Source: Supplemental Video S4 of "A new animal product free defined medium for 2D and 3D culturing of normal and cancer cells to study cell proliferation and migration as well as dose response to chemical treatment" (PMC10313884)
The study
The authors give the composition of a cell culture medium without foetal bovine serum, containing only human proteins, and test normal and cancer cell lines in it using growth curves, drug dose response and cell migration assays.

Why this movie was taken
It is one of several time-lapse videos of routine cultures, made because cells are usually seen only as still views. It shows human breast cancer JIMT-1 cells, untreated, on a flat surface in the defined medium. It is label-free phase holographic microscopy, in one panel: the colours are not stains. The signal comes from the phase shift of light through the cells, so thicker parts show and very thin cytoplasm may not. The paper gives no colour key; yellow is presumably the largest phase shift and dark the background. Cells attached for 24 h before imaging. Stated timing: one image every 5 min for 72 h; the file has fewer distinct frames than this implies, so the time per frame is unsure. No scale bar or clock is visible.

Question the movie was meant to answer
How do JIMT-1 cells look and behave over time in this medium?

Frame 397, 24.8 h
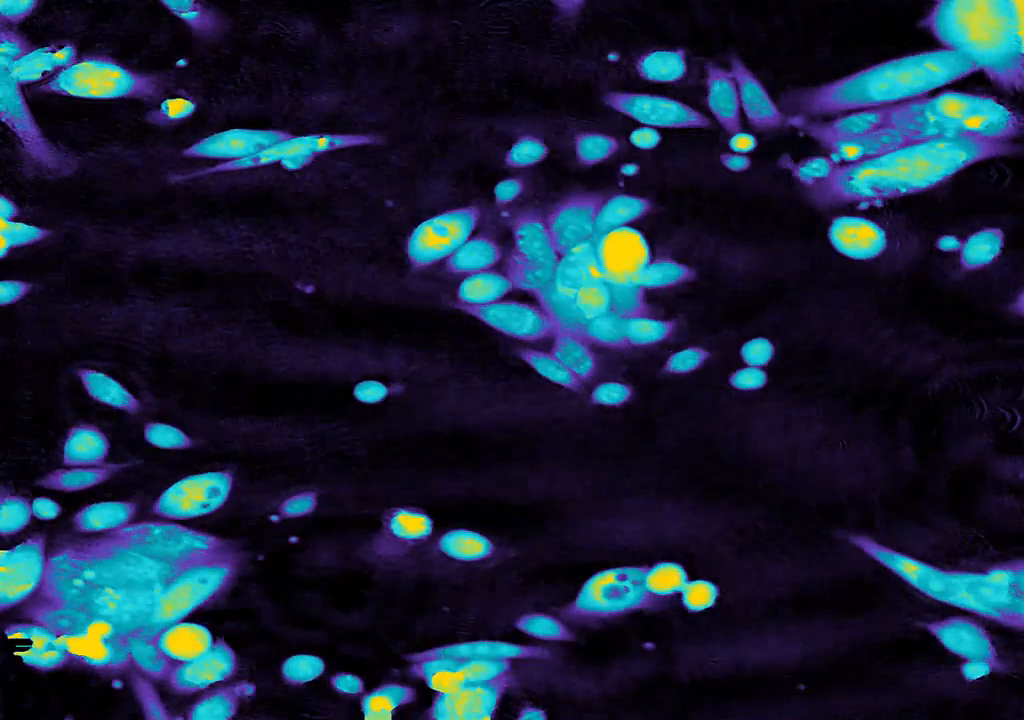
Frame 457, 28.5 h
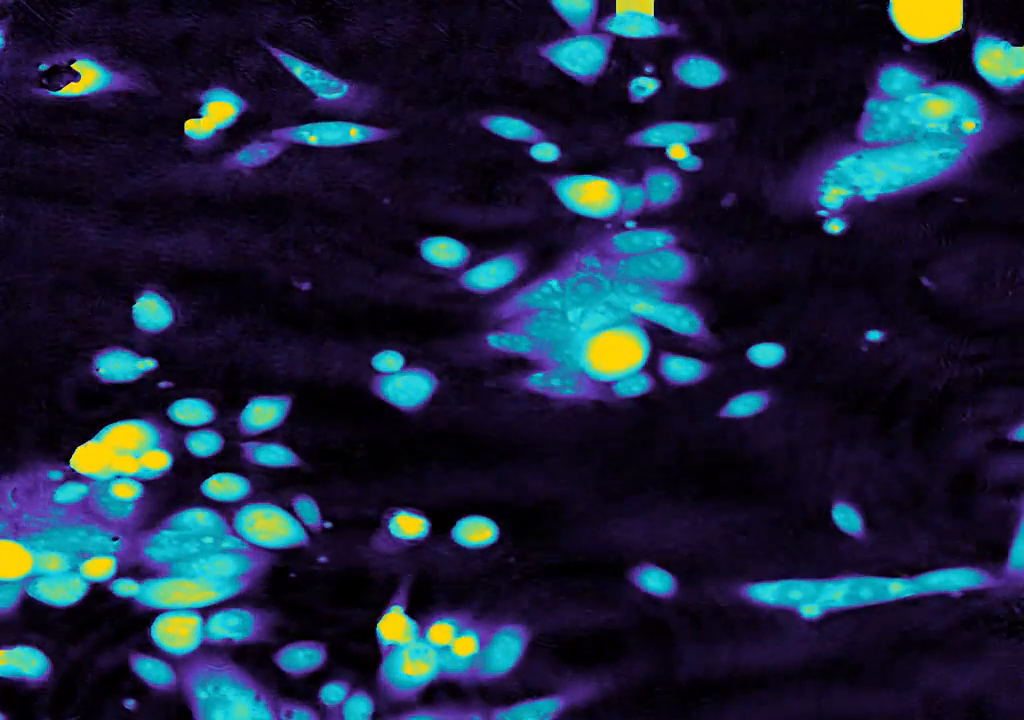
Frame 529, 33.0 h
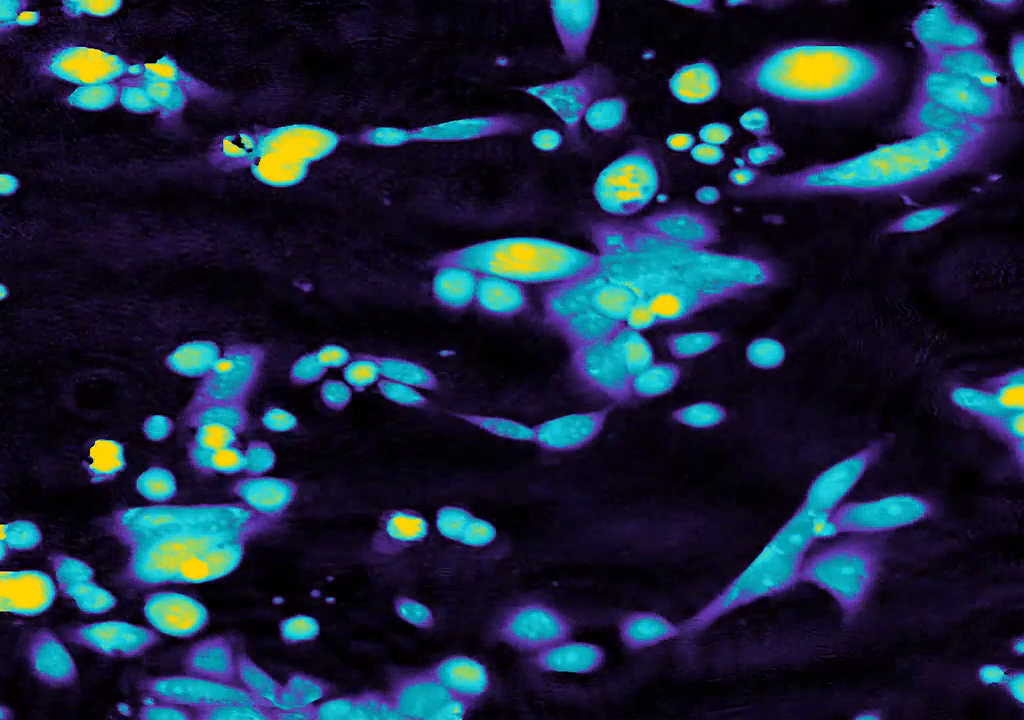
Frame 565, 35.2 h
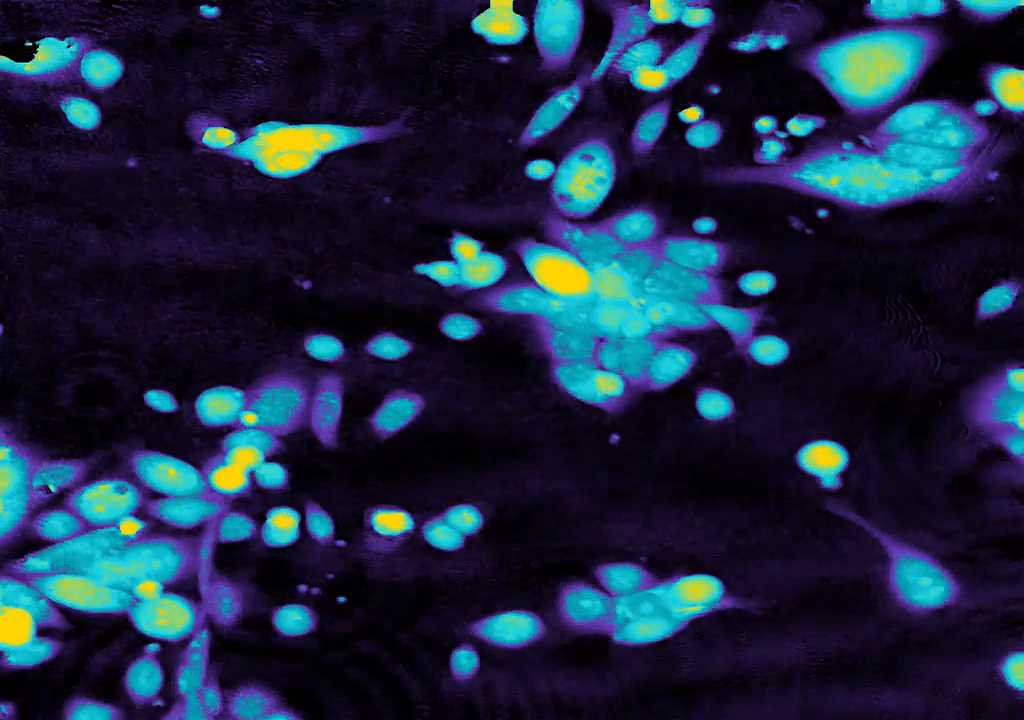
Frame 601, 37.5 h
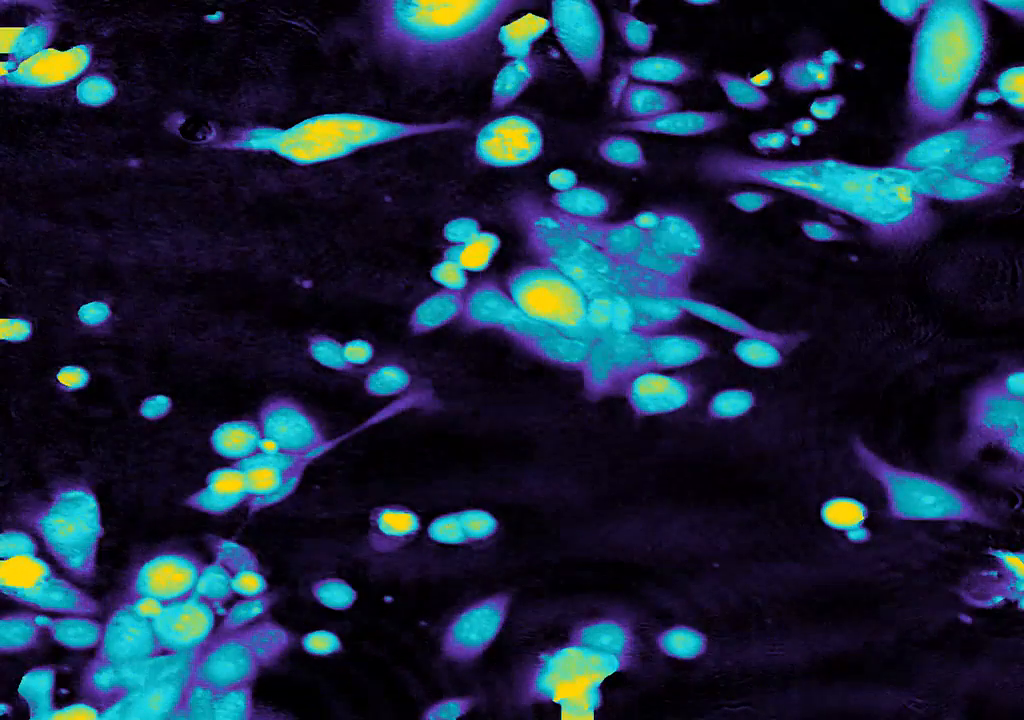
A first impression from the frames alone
A nearly sessile micro-clone: two sisters from one division each appear to divide again in place, about 22-23 h and 27 h later. Seen: a small cell divides at about 23.9-24.0 h (note 4). Small cells then occupy almost the same two spots in nearly every contact sheet. The one nearer the group becomes two at 46.5 h, and the other becomes two at 51.3-51.4 h. The 46.5 h pair is still at about the same place at 72 h, with no clear further division. Inference: this is a lineage with both sisters' cycle times readable by eye, roughly 22.5 and 27.5 h on the nominal clock, while neighbouring cells move long distances. The notes list these as unrelated divisions and call the population strongly motile, so a sessile, cycling subpopulation is missing from that account. The absence of a clear third round by 72 h could mean slower cycling late in the culture. Weak points are the second sister's track around 34-37 h, when other small cells pass, and the uncertain time per frame.

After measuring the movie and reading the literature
Two near-stationary sister cells both divide again
In one movie of breast cancer cells, one small cell that hardly moved divided, and both of its daughters stayed close by and divided again about a day later, although only this single family in the field was found to behave this way.

The wider claim fails first: I found no sessile, cycling subpopulation. Away from this site, 1 of 7 low-motility track windows grew more than 1.2-fold, against 33 of 59 mobile windows; in the other JIMT-1 movie tested, S5, 0 of 7 did. These counts are small and the S5 test is weak. What stands is one lineage with three divisions.

A small cell rests on bare surface beside the central group from about frame 225 and splits by frame 383. Sister A was tracked without loss to 743 and sister B to 825. The suspected gap at 34-37 h is clean. B touches a neighbour at 413 and 423-429, but the two separate in successive kept frames. A divides at 743-745 and B at 821-823, 362 and 440 file frames after birth. An uncalibrated phase proxy nearly doubles in both.

Mother and A lie in the slowest 10% of time-matched cells in 10 of 10 windows. B lies at the 16th-35th percentile in its first three windows and only later at 2-14%. All tracked cells slow through the movie. Why this lineage is slow is untested.

The later account is weaker. A fast visitor touches A as it divides, and at 749-753 I cannot tell whether the visitor or a newborn daughter leaves. By 1117 a cell from the group has joined the lower pair. No third division is seen, and growth looks slower, but thin cytoplasm is invisible here.

A sister difference of 4.9 nominal hours is unremarkable: in leukaemia cells it averages 2.3 +/- 2.7 h (PMC6303304). The nominal cycles, 22.6 and 27.5 h, are shorter than the paper's bulk doubling time of 41 h (Fig. 1B), but the clock is unsure. S3 and S5 have 865 frames, exactly 72 h at 5 min; S4 has 1153, exactly 96 h at 5 min, which would give 30 and 37 h. Cells in S4 move less per frame than in S5, which does not support a longer interval, so I leave it open.

The source text says of this movie only that it shows well-defined JIMT-1 cells. The graphical abstract, Figs 1 and 5 and the supplement show no single-cell cycle data. This is a sound, ordinary lineage readout, new only as one JIMT-1 case.

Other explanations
1. Another cell replaced a sister before division (the stated refuter). For: B's contacts at 413 and 423-429. Against: stepwise views and no jump above 21 px. Probability 0.05.
2. Heritable sessile cycling class. For: mother and A extreme in 10 of 10 windows, B later. Against: 1 lineage; B at 16-35% early; only 1 of 7 other slow windows grew here and 0 of 7 in S5; field-wide slowing. Probability 0.05.
3. A local adhesive or sheltered spot. For: mother and both sisters share it. Against: visitors cross it freely. Not tested further. Probability 0.15 as a contribution.
4. The visitor is one of the pair after 46.5 h. For: stayer dim and wide. Against: the leaving cell follows the visitor's trailing extension. Near even; it affects only the later pair, not the division.
5. Missing third round: slower growth late, or too little time. The phase proxy is lower than in the earlier generation, but thin cytoplasm is lost and pair identity is doubtful. Cannot tell.

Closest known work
PMC6303304 (opened by keyword passages): MOLM-13 leukaemia cells in micro-trenches; mean cycle 19.7 +/- 2.6 h, sister difference 2.3 +/- 2.7 h (85 pairs), sister correlation 0.85. Same: cycle time of both sisters read from label-free time-lapse. Differs: non-adherent, confined, many pairs; here one adherent JIMT-1 pair, free on a surface, with motility. PMC10313884 (source, opened): bulk doubling 41 h only. Seen as abstract openings only, not opened: PMC13082645 (MCF7 lineages), PMC9708068 (sister symmetry in organoids), PMC10769027 and PMC3928317 (cell growth, quantitative phase). Left as new: one JIMT-1 sister pair in this medium with its position record. No JIMT-1 single-cell lineage appeared in the hits of checks, which is a limited search.

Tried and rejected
- Replacement at 34-37 h: rejected frame by frame.
- Threshold tracking lost A at 585-587 on contact with an arm of the group; watershed carried it through.
- Duplicate frames: no identical kept pair and no parity pattern in images or cell steps.
- Noise jump at 699-701: identities unaffected.
- Apparent third-round division at 1001: a passing cell.
- Granddaughter tracking: nearest-object tracks merged.
- Cross-movie run gave no output; rerun for S5 only.
- Search for other slow growing cells: 1 of 7 and 0 of 7, so the subpopulation claim is dropped.

